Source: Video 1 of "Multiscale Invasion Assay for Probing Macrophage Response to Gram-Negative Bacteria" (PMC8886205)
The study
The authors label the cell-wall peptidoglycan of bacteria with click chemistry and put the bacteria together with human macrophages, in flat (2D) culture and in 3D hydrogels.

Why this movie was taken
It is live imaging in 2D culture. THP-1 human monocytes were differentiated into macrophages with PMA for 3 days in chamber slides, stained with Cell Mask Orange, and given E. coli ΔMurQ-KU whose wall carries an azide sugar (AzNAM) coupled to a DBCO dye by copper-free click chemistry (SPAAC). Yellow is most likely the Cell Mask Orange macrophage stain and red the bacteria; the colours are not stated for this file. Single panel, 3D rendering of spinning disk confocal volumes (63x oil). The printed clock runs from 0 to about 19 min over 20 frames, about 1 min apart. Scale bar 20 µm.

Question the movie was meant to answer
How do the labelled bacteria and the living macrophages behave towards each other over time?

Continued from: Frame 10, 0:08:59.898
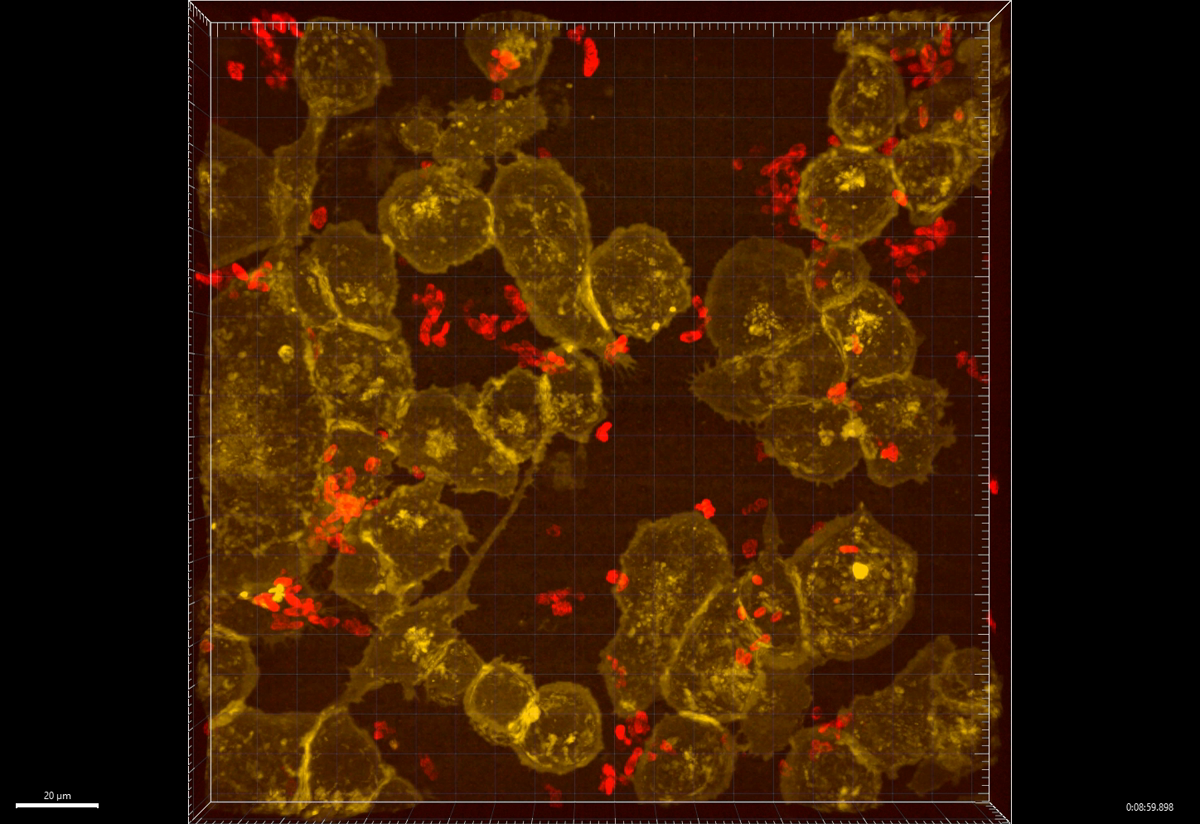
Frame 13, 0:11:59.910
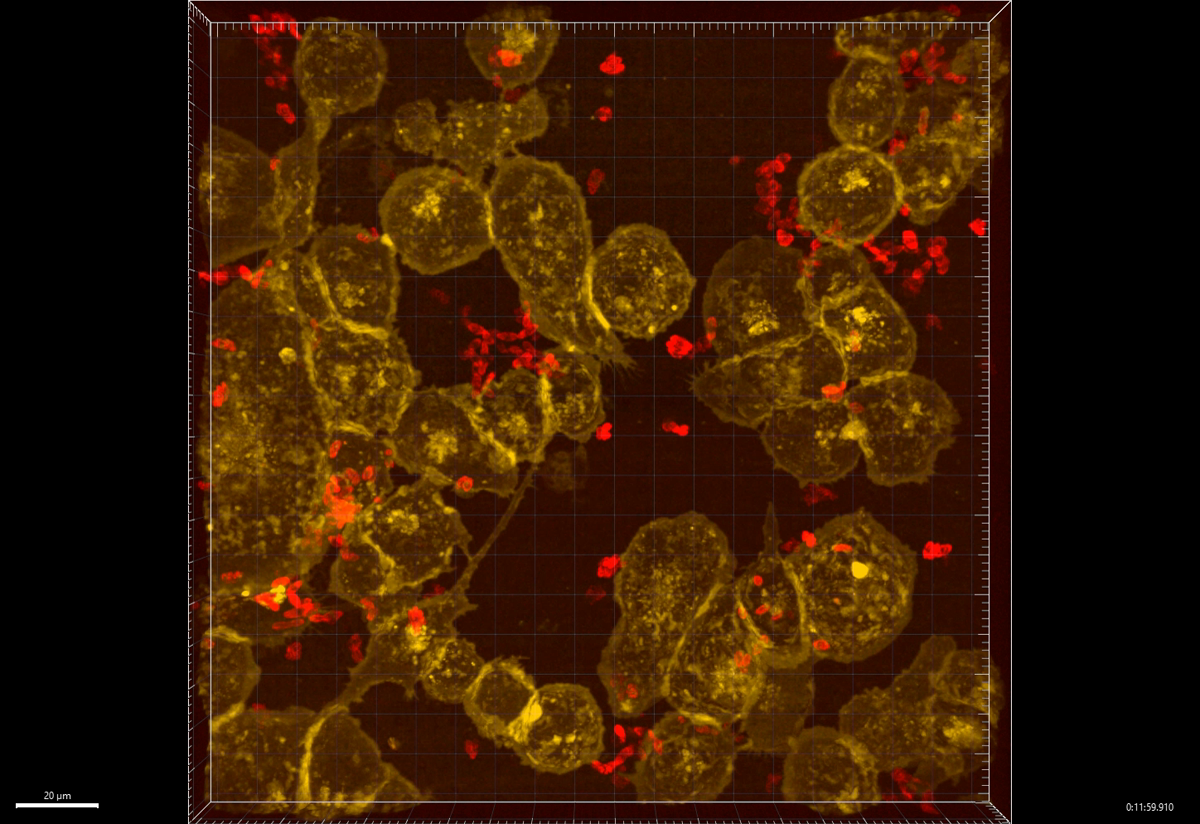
In the right-hand group, the rod pair that moved inward fades where it lies among the central puncta, down to faint rings. The bacteria still at the nearby seam dim far less over the same minutes, so bleaching alone does not easily explain it. Loss of labelled wall in a phagolysosome or dye quenching there are plausible, though bright overlapping membrane may also hide part of the signal.

Outside, bacteria organise around existing anchors. In the gap beside the elongated macrophage, separate clumps become one branched network, still rooted at the junction and now draped onto the small macrophages' margins; mutual sticking probably builds it. The clump at the elongated macrophage's lower tip was not held: a similar clump lies just off the spikes a minute later, then farther out each minute, while the spikes remain. This weakens my idea that filopodia held it.

A clump on the lower cluster's oblong macrophage and another beside the small macrophage below the gap stay put for all three minutes, whereas bacteria over the right-hand group's lowest right macrophage reach its edge and disappear.

The small round macrophage's rods and the neighbour's single rod have held for twelve minutes, though some at the small cell's edge are growing faint. The macrophages scarcely change outline, so any uptake here involves no visible cup.

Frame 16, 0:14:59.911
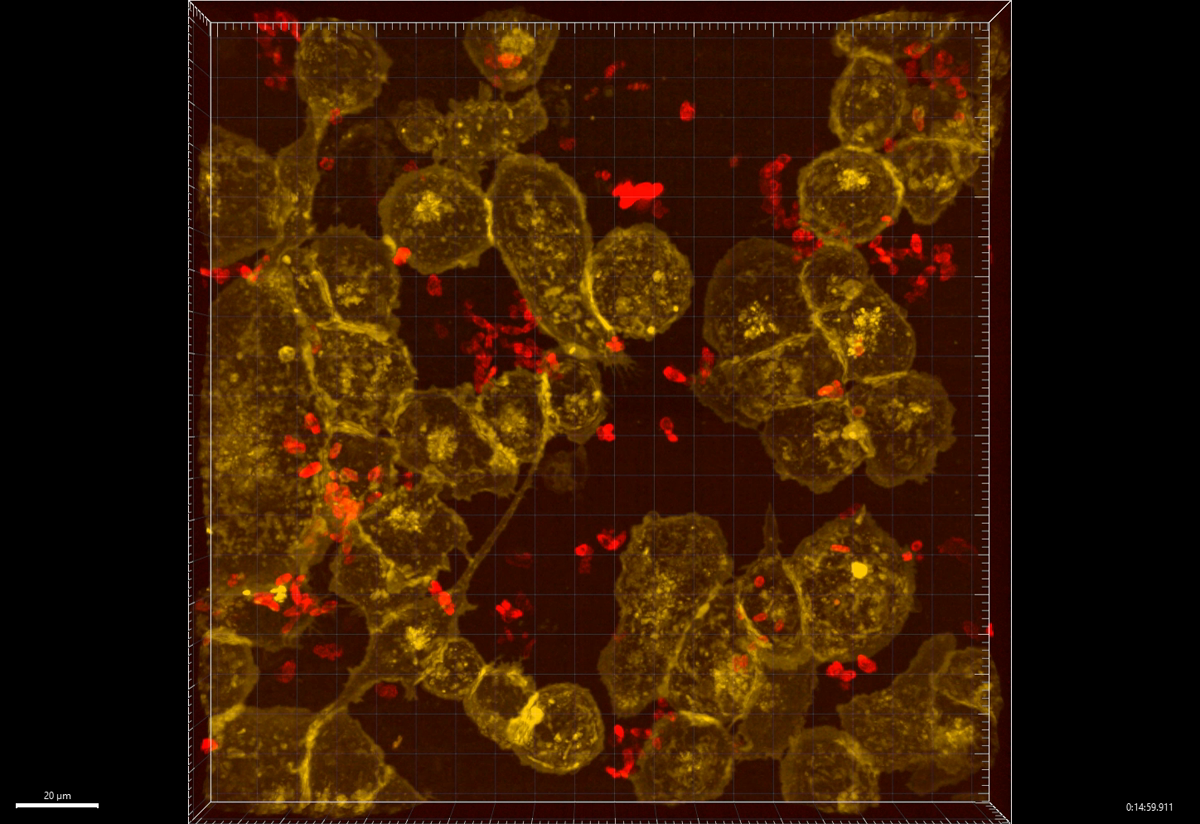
Bound bacteria now look settled while the rest keep turning over. The branched network in the gap holds almost the same shape for three minutes, whereas its free loop used to swing, so the added bacterium-to-bacterium links and membrane contacts have probably braced it. The clump beside the small macrophage below the gap also stays.

The faded rod pair remains among the central puncta of its right-hand macrophage, at roughly a quarter of its brightness before it moved, while the seam rods keep about two thirds. Those seam rods now lie over the corner of the tapered macrophage, perhaps being drawn in as well. The small round lower-cluster macrophage's rods and its neighbour's single rod have held for fifteen minutes, though several are dimmer.

The clump on the oblong macrophage, which I had listed as stable, has lifted off and sits just beyond the margin, so three minutes in place did not mean firm binding. Bacteria under its round neighbour likewise move off the edge. Rods gather over the very large macrophage beside the dense junction clump, probably arriving from the medium, and a new bright aggregate appears over open substrate near the round macrophage beside the elongated one.

A clump lies on the long, thin process for one frame, then is gone, again arguing against a trap. No cup is visible.

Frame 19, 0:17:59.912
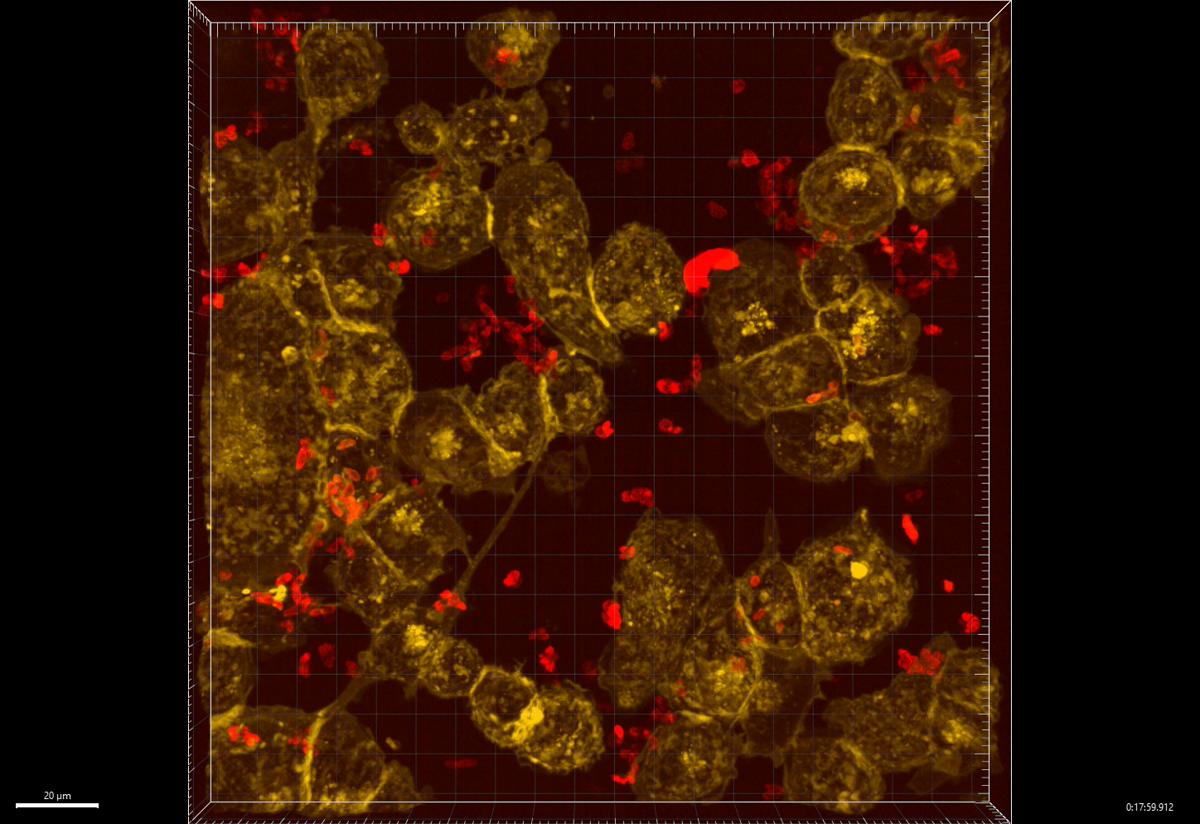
Most free bacteria are still carried past the macrophages rather than pulled in. The new bright aggregate travels about 18 µm in the first minute, across the edge of the round macrophage beside the elongated one, then slows to about 1 µm a minute as it lies bent against the right-hand group. Another clump crosses open substrate toward the lower cluster at more than 10 µm a minute, and the one at the elongated macrophage's tip detaches. These shifts run broadly the same way, so gentle flow is more likely than recruitment by the cells.

The gap network keeps its junctional base, but its lower arm leaves the small macrophages' margin and swings out. That corrects my idea that membrane contacts had braced it. Rods over the very large macrophage also thin out, while the dense junction clump persists.

The faded pair stays among the puncta of its right-hand macrophage, barely visible now. The small round macrophage's rods and its neighbour's single rod have held for eighteen minutes; the uppermost stays clear while those at the cell's edge are faint, so binding or uptake remains plausible but unresolved. No cup is visible; the elongated macrophage's tip spikes fade, by retraction or focus change.

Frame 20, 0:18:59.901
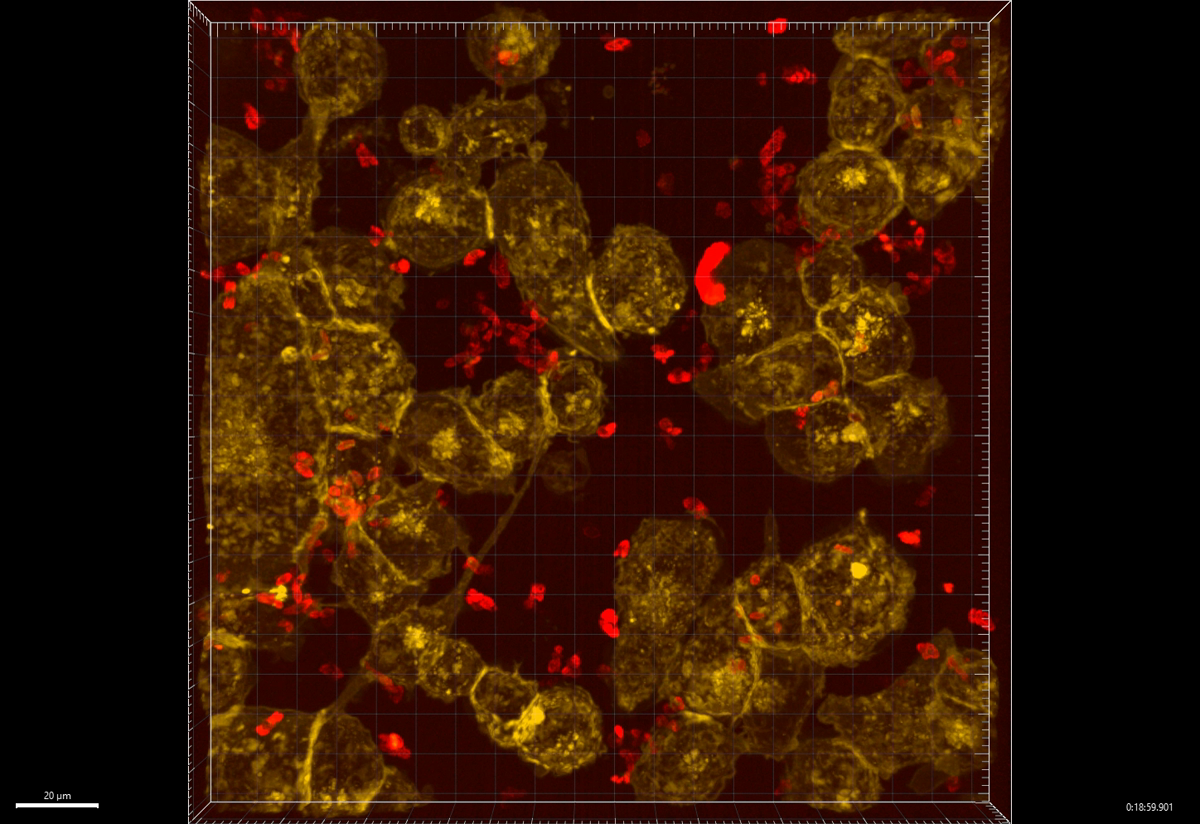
In this last minute the macrophages still hold a small set of bacteria while the rest exchange. The rods over the small round lower-cluster macrophage and its neighbour's single rod have now kept their places for nineteen minutes, some still clear and rod-shaped, others faint, so firm binding or uptake fits. The pair that moved inward in the right-hand group persists only as faint traces among the central puncta, the best candidate for uptake and wall loss.

The gap network keeps its junctional base and, this time, most of its shape. The dense clump at the junction beside the very large macrophage also persists.

Elsewhere, the clump at the lower end of the long, thin process now lies off it, with a smaller group newly overlying the process. Neighbouring free clumps appear to shift the same way, but others barely move, so any gentle flow acts unevenly on free and anchored bacteria. The large aggregate turns beside the right-hand group without spreading onto it, and a new clump appears near that group's seam rods.

Macrophage outlines hardly change. The movie shows selective retention amid reversible contact and one probable inward transport, but no demonstrated engulfment; depth sections or an outside-only stain would be needed.

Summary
Macrophages normally bind bacteria through surface receptors, surround them with actin-driven membrane and close a phagosome. This movie shows mostly the sorting of contacts, with one probable uptake. At 0:00, E. coli already lay against macrophage margins and clefts. By about 1 min, held bacteria could be told from exchanging ones. Several bacteria over macrophages at 3 min were gone by 4 min, so they were probably resting there. In the right-hand group, an end-to-end rod pair left a cell seam between 4 and 5 min, moved nearly 4 µm to one macrophage's central Cell Mask puncta, stayed there and faded. Rods over the small round lower-cluster macrophage and a single rod on its neighbour stayed in place for 19 min, several growing faint, as expected for firm binding or uptake. Dense clumps beside the very large macrophage and at the gap junction also lasted. The gap chain swung from its base, broke at about 9 min, became a branched network by 12 min, and partly released an arm by 18 min, so bacteria probably stuck to each other. Shared shifts around 15–18 min suggest flow. The macrophages scarcely migrated, and no cup visibly closed.

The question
The movie answers this partly. It clearly shows that contact is selective and mostly reversible: loose groups come and go while the rods on the two lower-cluster macrophages and the junction clumps remain. Bacteria mainly seem to reach macrophages by drifting, landing or joining attached bacteria. I saw no macrophage crawl toward them or extend a process that captured one; the spikes near a clump at 9–12 min did not hold it. Uptake is likely for the pair that moved inward: it travelled as a unit toward the cell centre, at a speed like that of phagosomes in other macrophages (about 2 µm per minute, PMC5719076), and stopped where lysosomes usually gather. It is not proven, because the rendering cannot separate rods on a macrophage from rods inside it, and some may have entered before recording. The pair's fading fits wall digestion but does not demonstrate it.

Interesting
The inward-moved pair fades to roughly a quarter of its brightness by 14 min, while rods left at the seam and exposed clumps keep about 60–75%. Bleaching explains the shared dimming, since newly arrived clumps are still bright; the extra loss could be wall digestion, dye quenching or masking by bright membrane. In other macrophages, phagosomes that move faster toward the centre fuse with lysosomes faster (PMC9512794), which would suit this timing. Moderately sure. Test with LAMP1 staining, optical sections, lysosome inhibition and a second, pH-insensitive bacterial label.

The most persistent clumps are rooted where macrophages meet. Junctions could offer more membrane and shelter from flow, or concentrate receptors. Fairly sure of the persistence, unsure of the cause. Test with controlled flow, receptor blocking, and sparse versus crowded macrophages.

At the lower end of the very large macrophage, bacteria surround intense Cell Mask foci throughout. These could be phagosomes or lysosomes receiving bacteria, or sticky membrane debris. Low confidence. Test with LAMP1 staining, optical sections and an outside-only bacterial stain.

